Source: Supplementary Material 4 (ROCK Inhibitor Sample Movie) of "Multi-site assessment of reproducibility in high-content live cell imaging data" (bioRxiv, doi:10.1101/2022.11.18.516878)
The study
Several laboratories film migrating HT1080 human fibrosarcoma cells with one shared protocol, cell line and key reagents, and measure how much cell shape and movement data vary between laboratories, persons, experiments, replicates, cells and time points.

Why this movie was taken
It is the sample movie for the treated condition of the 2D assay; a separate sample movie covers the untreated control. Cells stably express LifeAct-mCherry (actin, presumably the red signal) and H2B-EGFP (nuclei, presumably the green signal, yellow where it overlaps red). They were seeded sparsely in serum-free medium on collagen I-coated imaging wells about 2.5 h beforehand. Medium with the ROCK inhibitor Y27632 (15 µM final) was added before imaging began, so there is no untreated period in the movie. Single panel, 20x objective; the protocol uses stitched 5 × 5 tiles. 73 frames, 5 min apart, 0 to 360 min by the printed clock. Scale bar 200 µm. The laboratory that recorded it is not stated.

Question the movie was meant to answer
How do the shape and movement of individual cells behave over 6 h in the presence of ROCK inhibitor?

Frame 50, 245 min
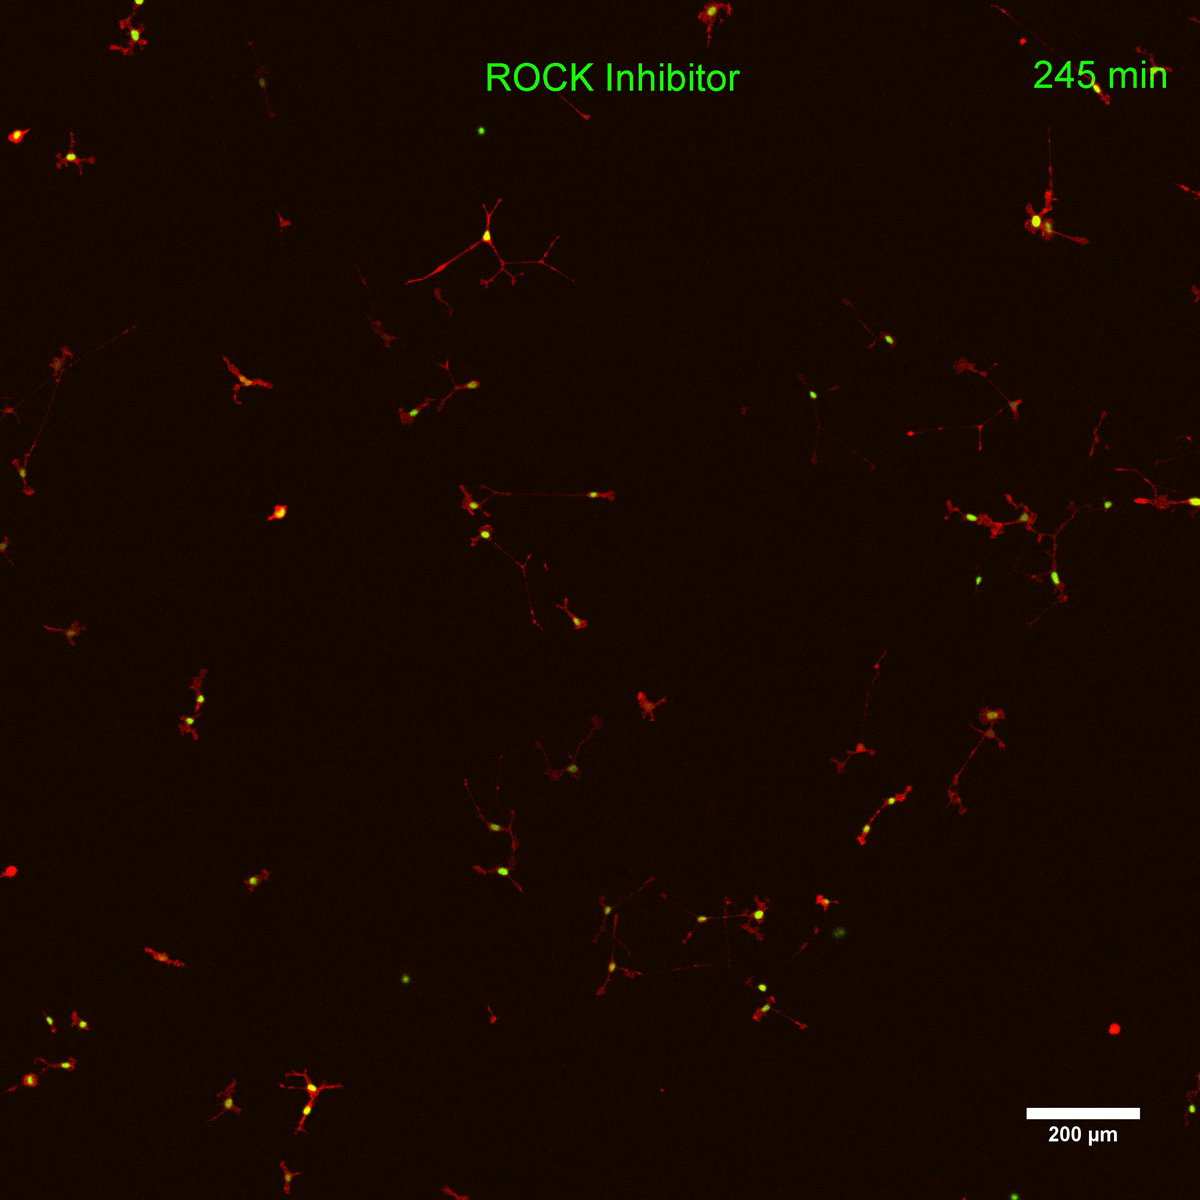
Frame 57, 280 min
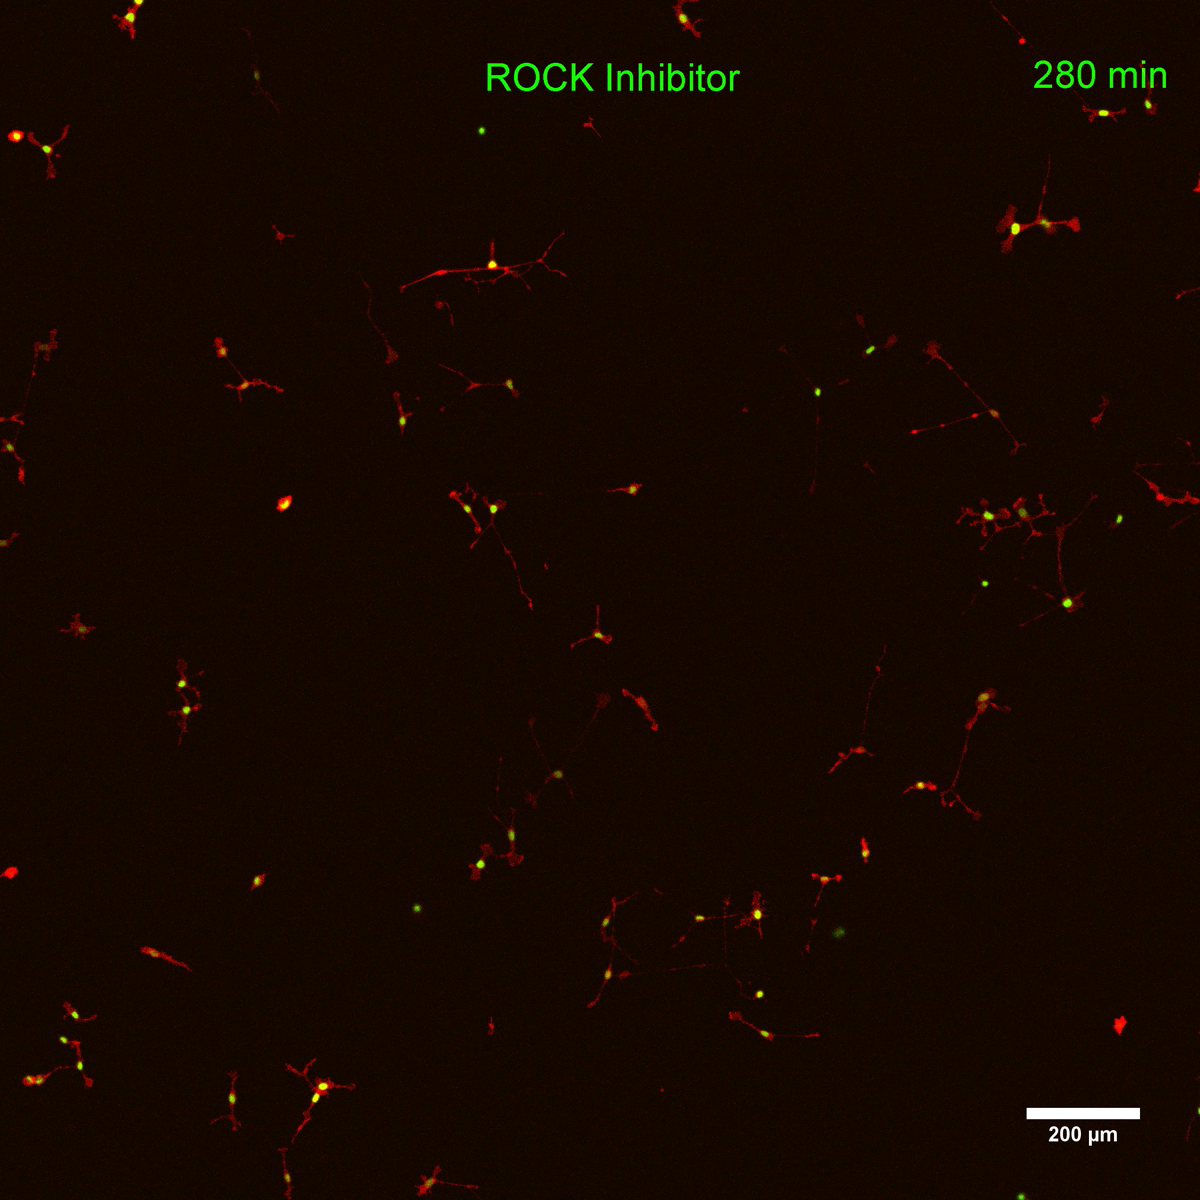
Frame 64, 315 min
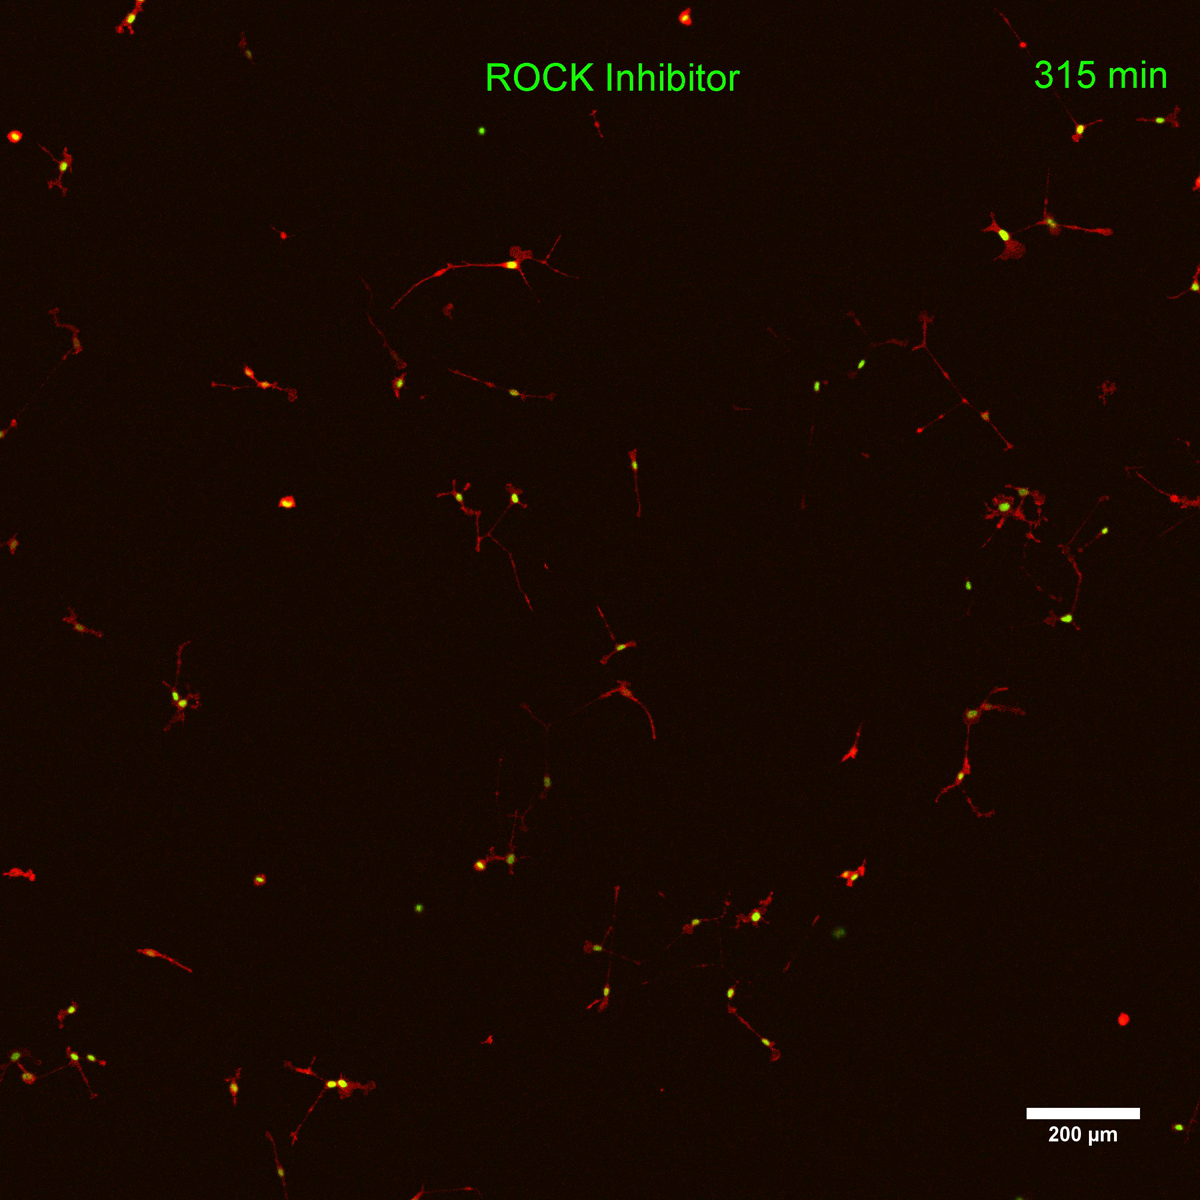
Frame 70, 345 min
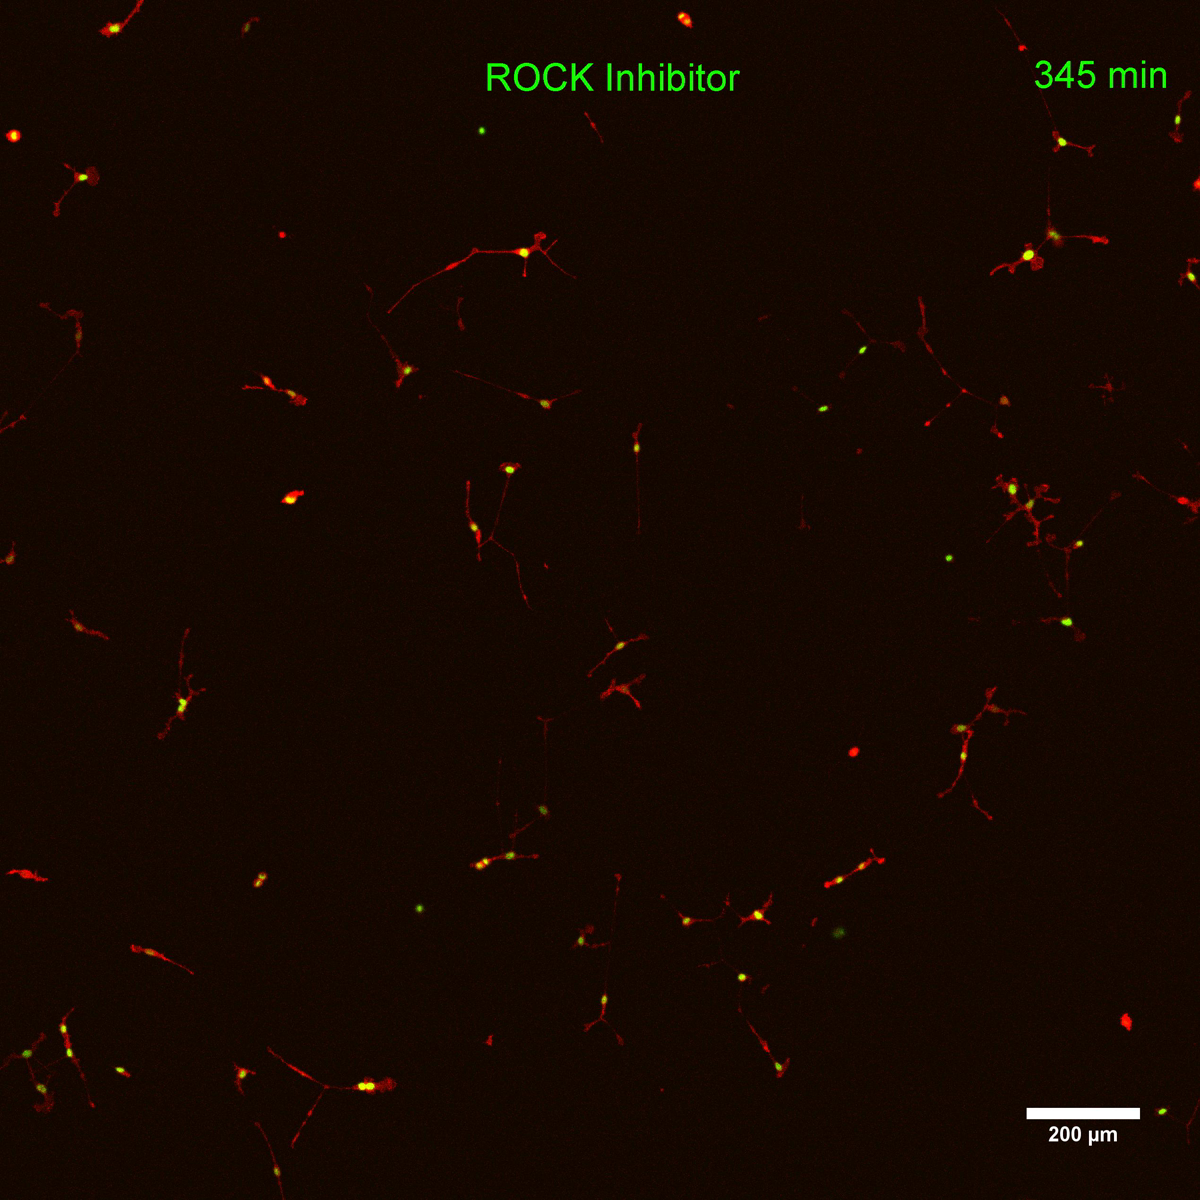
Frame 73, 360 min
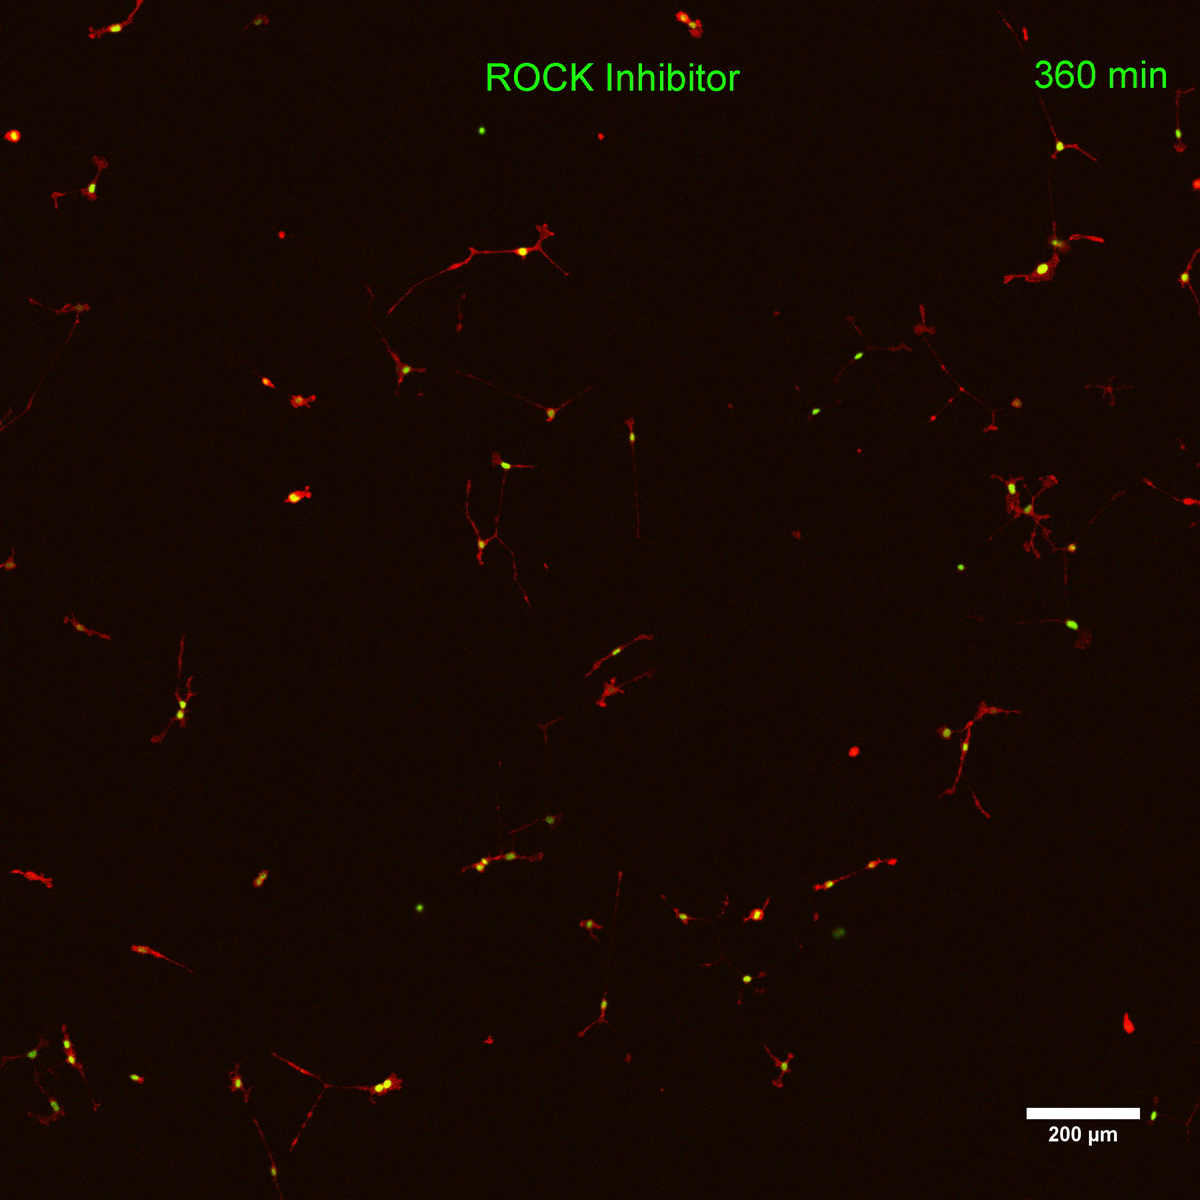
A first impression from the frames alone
A different cell meets an abandoned anucleate tail base and appears to incorporate or annex it. Seen: the tail base, shed at about 115 min, remains as a dim stalk with a changing end. From about 265 min the neighbour, not the parent, moves toward it. By about 305-315 min its body meets the stalk, and to 360 min the two look like one cell with a long thin rear process. The apparent tail was therefore not drawn out by this cell. Inference: the cell adheres to the remnant, follows it as a guide, engulfs part of it or fuses with it. Established: LifeAct overlap alone cannot separate these. If such annexation occurs, tail length in treated cells can overstate a cell's own failure to retract.

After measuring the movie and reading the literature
A cell joins another cell's cast-off living tail
In one film of ROCK-inhibited tumour cells, a crawling tail piece shed by one cell meets a different cell more than three hours later; from then on the two look like one long-tailed cell, but the film cannot show whether they fused or merely stuck together and overlapped.

A cell that cannot pull in its tail can leave a piece of itself behind. In this film of ROCK-inhibited HT1080 cells, one such piece survives, crawls, and meets a cell that did not make it. What happens to membranes at the meeting was not tested: that needs two colours or a photoactivated dye.

The identities are secure. Parent, recipient and the double-ended neighbour differ in nuclear brightness and can be followed throughout. The parent's last thread is seen at frame 23 and gone at frame 24, 110-115 min. The piece has no nucleus but keeps a changing lamella for over three hours. It moves down while the recipient moves up, across a gap of about 75 um at frame 54.

Contact comes later than first reported. A gap is resolved through frame 64, and the objects join at frames 65-66, 320-325 min. For the remaining 35 min they do not separate. The recipient's nucleus moves into the junction, and the object looks like one cell with a tail of nearly 200 um. Total actin label equals cell plus piece. So the practical point stands for this one cell: its apparent tail was not drawn out by it.

True incorporation is another matter. For fusion, the front takes the recipient's brightness within one frame, the near stalk brightens late and the far end rises 13%, within its spread. Against it, the middle of the stalk dims. Of three contacts found between shed pieces and foreign cells, only this one lasted; two that looked merged came apart. A weak cell's attached process also joined a brighter cell, with no rise in the weak cell's signal. I favour adhesion with overlap (about 55%) over fusion (about 25%); engulfment and track-following are less likely.

A drug link is plausible but unproven. A filter gave 18 long-lived anucleate objects in the treated film and none in an equally sensitive control, but only 6 of 18 passed a stricter detachment test, and there is one film per condition.

The paper does not mention or plot shed tails; it filters oversized cells and debris generically. Tail elongation under ROCK inhibition, motile cytoplasts and uptake of micrometre-sized migration remnants are known. What remains new is one large motile remnant joined by an unrelated cell, found in no abstract I searched.

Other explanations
1. Membrane fusion, about 25%. For: outlines merge within 5 min, front at recipient brightness, nucleus enters the junction, no separation, near stalk brightens late, knob +13%. Against: middle stalk dims, no spread of label in the second joining, 2 of 3 piece contacts reversible. A narrow or broken stalk and actin-bound LifeAct weaken these negatives.

2. Engulfment or nibbling of the fragment's front, about 12%. For: the front vanishes while total red is conserved. Against: no compact internal bright body; the stalk stays outside and extended. About 1.8 um/px with no z cannot exclude it.

3. Chance crossing, or using the remnant as a track, about 8%. For: the cell advances along the line of the stalk. Against: it does not pass a recognisable intact remnant and stays at the junction for 35 min. With one case, attraction cannot be told from chance.

4. A parent rejoining its own tail, or a tail drawn out by the recipient: excluded by nuclear tracks and the resolved gap.

5. Display, drift or stitching artefact: very unlikely.

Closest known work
Nearest opened: PMC11473597 (by keyword), migrasomes, about 0.5-3 um, left on retraction fibres and engulfed by other cells. Same: a migration remnant passes to a neighbour. Differs, and what is left as new: this remnant spans over 100 um, crawls for over three hours, and is joined end-on by an unrelated cell with its stalk still extended. That is one case, without proof of uptake.

PMC4848558 (by keyword): Y-27632 gives elongated trailing ends in monocytes on 2D, and Rho loss impairs tail retraction. Same: retraction failure. Differs: the passages seen do not describe shed pieces joining another cell.

PMC7956485 (by keyword): review of trogocytosis and of endoderm cells eating germ-cell lobes. Same: part of a cell taken by another. Differs: there the eater causes scission; here the piece was shed 200 min earlier.

PMC12341899 (by keyword) and PMC13419584 (by keyword): cytoplasts without nuclei migrate. Same: anucleate motility. Differs: artificially enucleated amoebae, and neutrophils that lost nuclear signal; no joining in the passages seen.

PMC11524473 (not opened): microglia cannibalism, by abstract only.

Ten searches returned no report of a motile shed tail joining an unrelated cell; they match titles and abstracts only.

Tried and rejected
- Added red signal as proof of fusion: rejected, because overlap also conserves the sum.
- Label spread into the far stalk as a fusion test: knob +13% within spread, middle stalk down. Not decisive, as the stalk is thin and nearly broken.
- 18 automatic objects as 18 shed pieces: rejected. Only 6 (numbers 0, 1, 6, 9, 13 and 16) are detached in at least 80% of frames at a low threshold; several others are visibly attached arms or tails.
- Objects ending in a nucleated one (4 of 18) as an annexation rate: rejected. Candidates viewed included the source cell's own thin tails and arms.
- Pull on the stalk as a sign of coupling: far tip y about 273 (f54), 276 (f64), 282 (f73), a drift already under way, and the kink at y about 320 stays. No clear tug.
- First reader's contact time of 305-315 min: rejected; a gap is resolved to f64.

